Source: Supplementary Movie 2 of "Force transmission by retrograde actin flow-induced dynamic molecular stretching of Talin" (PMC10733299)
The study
Talin is an adaptor protein that can bind both integrins, at cell-matrix adhesions, and actin filaments. The authors use single-molecule speckle microscopy in live Xenopus laevis cells, together with talin mutants and simulations, to ask how talin connects the two.

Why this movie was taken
To follow individual talin and actin molecules in the same field at the same time. An XTC cell spread on glass coated with poly-L-lysine and laminin carries Xenopus talin1 tagged with EGFP (green) and actin labelled with the dye CF680R (red). Each speckle is treated as a single labelled molecule; molecules that diffuse freely do not form speckles. The legend names the construct EGFP-xTalin1, while the main text says xTalin1-EGFP. One merged two-colour panel; the cell edge is not labelled and there is no clock. The legend says one image every 2 s for 110 s, but this file has only 26 frames, so the exact timing is unsure. Scale bar 3 µm.

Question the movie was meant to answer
How do individual talin molecules move, if at all, compared with individual actin molecules in the same region?

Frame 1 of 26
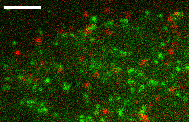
The thin, spread periphery of an XTC cell uses talin as a clutch between its actin network and the laminin beneath it. Talin's head binds the integrin tail, while its long rod carries actin-binding sites and helical bundles that, in other work, unfold under force. In XTC lamellipodia, actin is known to assemble near the edge and flow inward as a network, so an actin molecule built into a filament rides that flow until its filament disassembles. A talin molecule held only by integrin should stay put, one held only by actin should travel with the flow, and one gripping both should feel tension. Comparing the two molecules' paths will show which links are engaged.

At this moment, both proteins are present as bound molecules: talin speckles are scattered through the region among fewer labelled actin speckles, against a haze that probably includes unbound talin. That haze stops sharply along one side, with talin and actin speckles close to the line, so this is probably the cell edge. One dim talin speckle sits almost 1 µm beyond it, so it is probably stuck to bare glass. Some talin signal forms broader patches, perhaps several molecules gathered at adhesions. A few talin and actin speckles overlap, but at this resolution that does not prove binding. A single frame cannot yet tell moving from stationary molecules.

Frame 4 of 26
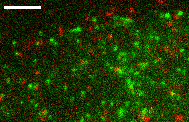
Talin already shows two behaviours against the inward-flowing actin network: beside the edge it mostly stays anchored, while deeper in the cell much of it travels with the actin. Several actin speckles shift together away from the edge, by roughly 0.2–0.3 µm over three frame intervals. That shared direction fits filaments carried in a retrograde flow and supports the placing of the edge. With the timing unsure, this is about 20–50 nm/s.

Near the edge, at least three talin speckles keep their places within measurement error, one of them while an actin speckle beside it slides inward. These talins are probably held by integrin on laminin, with their actin links absent, brief or slipping, or stretched; position alone cannot distinguish these. The speckle beyond the edge is just as still, so stillness alone does not prove an adhesion.

More than about 3 µm inside, roughly ten of the talins that can be followed move 0.2–0.3 µm inward, as far as actin does, while others among them stay put. Actin probably carries the movers. Other talin speckles appear or vanish within a frame or two, which suggests short-lived binding, though bleaching or blinking could contribute.

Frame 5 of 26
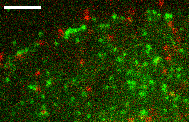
Actin keeps creeping inward while bound talins near the edge stay put, so these talins are probably held to the substrate against a moving network. Over this single interval several actin speckles step away from the edge by roughly 0.05–0.15 µm, close to the limit of localisation but in the same direction as before. Talin speckles near that edge hold their positions, as expected if integrin anchors them, although so short a step cannot show whether the deeper talins have moved.

Other talins turn over faster: one of two adjacent speckles near the edge is lost while its partner stays, and several interior speckles are replaced by new ones elsewhere.

The new behaviour is a talin streak that lengthens to almost 2 µm along the cell edge, while a broad patch farther along disperses. Actin flow is too slow to stretch talin this far in one frame, and it runs across the streak rather than along it. The streak more likely reflects several molecules binding together at the edge, or talin diffusing along the membrane during the exposure. This also weakens the earlier idea that such patches are all adhesions, since some last only briefly.

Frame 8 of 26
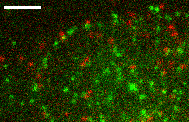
Two bound talin populations remain mixed in this field, one carried inward with actin and one held in place. Of about 28 talins that can be followed over these three intervals, nearly half shift inward by roughly 0.1–0.3 µm, mostly frame by frame and in the actin's direction, while actin typically advances 0.2–0.25 µm. Most of the movers lie deep in the cell, and several have been travelling since the start. They are probably carried by actin, with integrin unbound, slipping or itself moving, although blinking within a multi-molecule patch could mimic some of this drift.

Other talins stay anchored, including most of those near the edge and about as many deep among the movers, so depth favours carriage without deciding it. A stationary talin could still hold sliding actin if its rod extends.

The long talin streak along the edge shrinks within one frame, partly returns, then shrinks again, favouring brief binding or membrane diffusion over a stable adhesion.

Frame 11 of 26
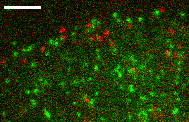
Talin's two behaviours persist, divided partly by place: anchored talin prevails beside the cell edge, and carried talin is common deeper in. Most trackable actin speckles keep flowing inward, about 0.2–0.3 µm over three intervals. About half of the 26 talins that can be followed drift 0.1–0.3 µm the same way, and several of these have moved steadily since earlier frames, so actin is probably carrying them. Near the edge, talin signal lies beside one inward-moving actin speckle, but it jumps from side to side of it, so this looks like exchange rather than carriage.

The other half of the talins stay within measurement error. One sits just inside the edge, and others lie deep among the movers. In the interior, actin advances about 0.2 µm toward a talin patch that does not follow; a brighter patch below also stays put while losing signal. Integrin probably anchors these, with slipping, absent or extended actin links.

A new actin speckle appears on the edge side of one already moving inward, consistent with fresh filament assembly there. Several talins vanish or appear, so many attachments remain brief, bleaching and blinking aside.

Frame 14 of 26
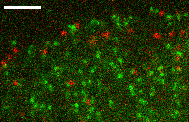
Actin keeps turning over and flowing inward, and interior talin now moves with it in many places. Most trackable actin speckles travel about 0.2–0.4 µm over these three intervals, though one near the edge ends only about 0.1 µm from its start. About half of the 23 talins that can be followed move at least 0.15 µm inward, most of them several micrometres inside the cell, and some continue steady paths begun frames ago. A few of the longest steps may be one molecule replacing another, but the shared direction and speed favour carriage by actin.

A smaller group is still. One talin just inside the edge holds its position in every frame, and an interior talin moves about 0.1 µm at most while neighbouring actin advances 0.2 µm. Integrin probably anchors both against a slipping or unconnected network.

New actin speckles appear near the edge and deeper inside, and at least two persist and move inward. Filaments are therefore probably assembling throughout this region, as known for XTC lamellipodia [PMC2654150]. A bright talin appears beside one of these edge speckles, but proximity does not prove binding. Elsewhere, a bright interior talin streak disperses within two frames, again indicating short-lived attachment.

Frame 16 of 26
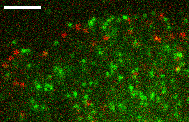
Near the edge, actin outlasts much of the talin beside it, so any grip there is brief, while deeper in, talin continues to ride the flow. Most trackable actin speckles move inward by roughly 0.1–0.25 µm over two intervals. The bright talin patch that appeared beside an edge actin speckle by the last note dims within one frame, leaving only a small talin speckle on its edge side, while the actin persists and moves slightly inward. If talin linked to that filament, the contact was short, bleaching aside.

A talin just inside the edge stays put in all three frames, as expected for integrin anchoring, and a similar number of interior talins stay put as move. The movers, about a dozen of the deeper talins, advance 0.1–0.3 µm in the actin's direction. Two intervals make each of these weak evidence alone, but many continue longer inward paths, which supports carriage.

Talin gathers afresh in patches and a short arc along the edge, probably by new binding or membrane diffusion. One interior actin speckle vanishes, through filament disassembly or bleaching.

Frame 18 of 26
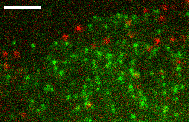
Actin keeps flowing inward beneath a fresh supply of filaments at the edge, and most of the deep talins that can be followed travel the same way. Near the edge, several actin speckles move inward about 0.15–0.25 µm over these two intervals; a few deeper ones move only about 0.1 µm, near the measurement limit. Two new actin speckles appear outside an existing one and step inward by the next frame, probably newly assembled filaments joining the flow.

Deep in the cell, about 16 of 26 talins followed through several frames move at least 0.1 µm inward, at about the speed of actin, so actin probably carries them. Others hold position in all three frames, including one just inside the edge and at least two in the interior, so integrin anchoring probably also reaches well inside this region. A small talin left when an edge patch collapses drifts inward about 0.25 µm, but its changing shape makes that path uncertain.

The edge arc and a bright talin streak disappear within two frames, supporting short-lived gathering rather than stable adhesion. Two interior actin signals also disappear, through disassembly or bleaching.

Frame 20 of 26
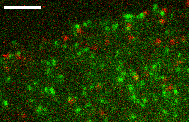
Talin redistributes by exchange while actin keeps flowing inward. Along the edge, several talin patches brighten or appear within one or two frames, some next to actin speckles that were already there, while the interior loses roughly a quarter of its talin speckles. No talin is seen travelling between the two, so the change probably reflects local unbinding and new binding, perhaps helped by membrane diffusion. Chance, blinking and uneven detection of faint speckles could also contribute.

Most trackable actin speckles advance about 0.1–0.2 µm. At least five talins hold position in all three frames, near the edge and deeper in, again consistent with integrin anchoring.

About half of the deeper talins that can be followed move at least 0.1 µm inward instead. In the best paired case, interior talin signal overlaps an actin speckle and both shift in two similar steps, although talin's changing shape leaves replacement possible. Many of the other movers extend paths that were already heading inward, so carriage by actin is the simplest reading. Deeper inside, one actin speckle disappears and others appear, consistent with filament turnover.

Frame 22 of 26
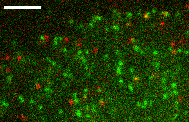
Talin's contacts keep exchanging along the edge, against an actin network that persists and moves inward. The two bright talin patches at the edge disperse within one frame. Talin arcs form farther along the edge, then largely break up by the next frame, consistent with short-lived gathering or membrane diffusion rather than lasting adhesion.

Many trackable actin speckles move about 0.1–0.25 µm inward. One behind the edge holds for a frame and then vanishes, through filament disassembly or bleaching. New ones appear near the edge and in the interior and persist into a second frame, probably newly assembled filaments. The new edge actin keeps a small talin beside it in both frames, but two frames cannot show whether they are linked.

The deeper talins that can be followed split about evenly. Roughly nine hold their positions, one while neighbouring actin shifts at least 0.1 µm, so integrin probably anchors them. About as many move 0.1–0.3 µm inward, several continuing long inward paths, so actin probably carries these. Talin still overlaps that neighbouring actin speckle as it creeps inward, which supports carriage, although replacement remains possible.

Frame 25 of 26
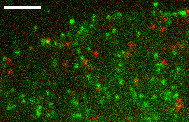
Talin now appears to be carried by actin close to the edge as well as deeper in. Beside an edge actin speckle, talin stays close through all four frames. Both creep inward by roughly 0.2–0.3 µm in small steps, though the talin signal broadens at the end, so a molecule may have been added or swapped. Farther along, a talin appearing next to another actin speckle follows it inward for two intervals, which is weaker evidence. Deeper in the cell, about ten talins drift 0.1–0.3 µm inward, several on paths that have continued for ten frames or more.

Other talins remain anchored, probably by integrin. One at the edge holds its position while brightening, perhaps as another molecule binds, and an interior one stays put while nearby actin shifts about 0.15 µm.

Many actin speckles advance about 0.2–0.4 µm, but one deep speckle barely moves before vanishing, so flow is uneven or its filament was held locally. Meanwhile the edge has crept outward along two stretches, by about 0.5 µm since the start, so actin assembly there probably outpaces the inward flow. Talin streaks inside the cell form or disperse within a frame or two, while another lengthens along the edge, fitting transient gathering.

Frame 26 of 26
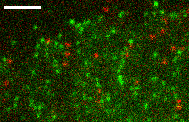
Talin ends the movie as it has behaved throughout: some molecules stay anchored while actin slides past, some ride inward with the network, and many others bind only briefly. Over this single interval several actin speckles move about 0.1–0.15 µm inward, though others barely move. At least two talins at or just inside the edge keep their places. An interior talin also stays put while the actin beside it shifts about 0.15 µm, as expected for integrin anchoring with a slipping, absent or extended actin link.

Talin remains beside a few edge actin speckles, but at one of them its broad signal splits and shifts, so that contact looks like exchange rather than continued carriage.

The edge streak largely breaks up and a new talin cluster forms farther along. Inside the cell, talin lines up in a chain more than 3 µm long, running roughly along the flow. Its inner part was already there, made of talins seen over many frames; only the outer part fills in now, too fast for flow to have moved talin there, so by new binding, diffusion or chance. Overall, actin moves mainly as a flowing network, whereas bound talin is mixed: mostly stationary beside the edge, more often carried deeper in, and often short-lived, bleaching and blinking aside.

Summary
Talin can couple actin flow to the substrate by binding integrin with its head and actin with its rod. Here, actin assembled into filaments moves away from the cell edge throughout the movie, by about 85 nm per interval within 3 µm of the edge and 60–65 nm deeper in, while new actin speckles appear near the edge and deeper inside. This fits retrograde flow with distributed filament turnover. The edge itself creeps outward by about 0.5–0.7 µm along two stretches, mostly after frame 18, so assembly there probably exceeds the inward flow.

Bound talin behaves in three ways, and depth matters. Near the edge, most talins that last are stationary, probably held by integrin. More than 3 µm inside, of about 45 talins followed for at least seven frames, 24–30 drift inward at 40–80 nm per interval, overlapping actin's speed, and 9–11 stay still among them. Many more speckles last only one or two frames, and patches and streaks along the edge gather and disperse just as quickly, in frames 5, 16–22 and 26.

The 25 intervals span 50 s at 2 s each, or about 110 s if the file covers the stated duration, putting actin flow at very roughly 15–45 nm/s.

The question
The movie largely answers this. Actin molecules flow inward together, with few slow exceptions, whereas bound talins are mixed: many stay still while actin slides past, and many others travel with it from the first frames to the last, chiefly in the interior. The difference in motion is clear, but the exact fractions are not, because talin is dense, following long-lived speckles favours some molecules, and the count shifts with how speckles are linked. Apparent carriage could sometimes be replacement, and short tracks could reflect bleaching. Overlap does not prove binding, and a stationary talin may be unlinked to actin, slipping, or stretched between integrin and actin. The uncertain tag position matters too, because a label at the head or at the rod's end would report different motion.

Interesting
A talin speckle just inside the edge, and two deeper in, keep their positions within about 0.1 µm across almost every frame, while many neighbours last only a frame or two. This could mean long-lived integrin links or sites of repeated rebinding. A similar, equally steady speckle lies almost 1 µm outside the cell, where it is probably stuck to glass, and the study's companion talin movie also shows still speckles off the cell. I am fairly sure of the positions, but some still speckles under the cell could likewise be glass-bound. Continuous tracking at several exposure rates, with integrin-binding mutants, would separate these.

Interior talin often moves along lines parallel to the flow, and the chain in frame 26 builds on talin already there. In the companion movie, talin along similar lines overlaps paxillin, so these may be adhesions whose talin slips inward with actin; confidence is low to moderate, since paxillin is not labelled here. Imaging paxillin in the same field would test it.

Actin flows about a quarter more slowly deep inside than near the edge. In other cells, new adhesions slow the flow behind them [PMC2535565], so talin links might be braking the network; confidence is low to moderate. Mapping flow with denser actin labelling against stationary talin, then repeating with talin depleted, would test this.

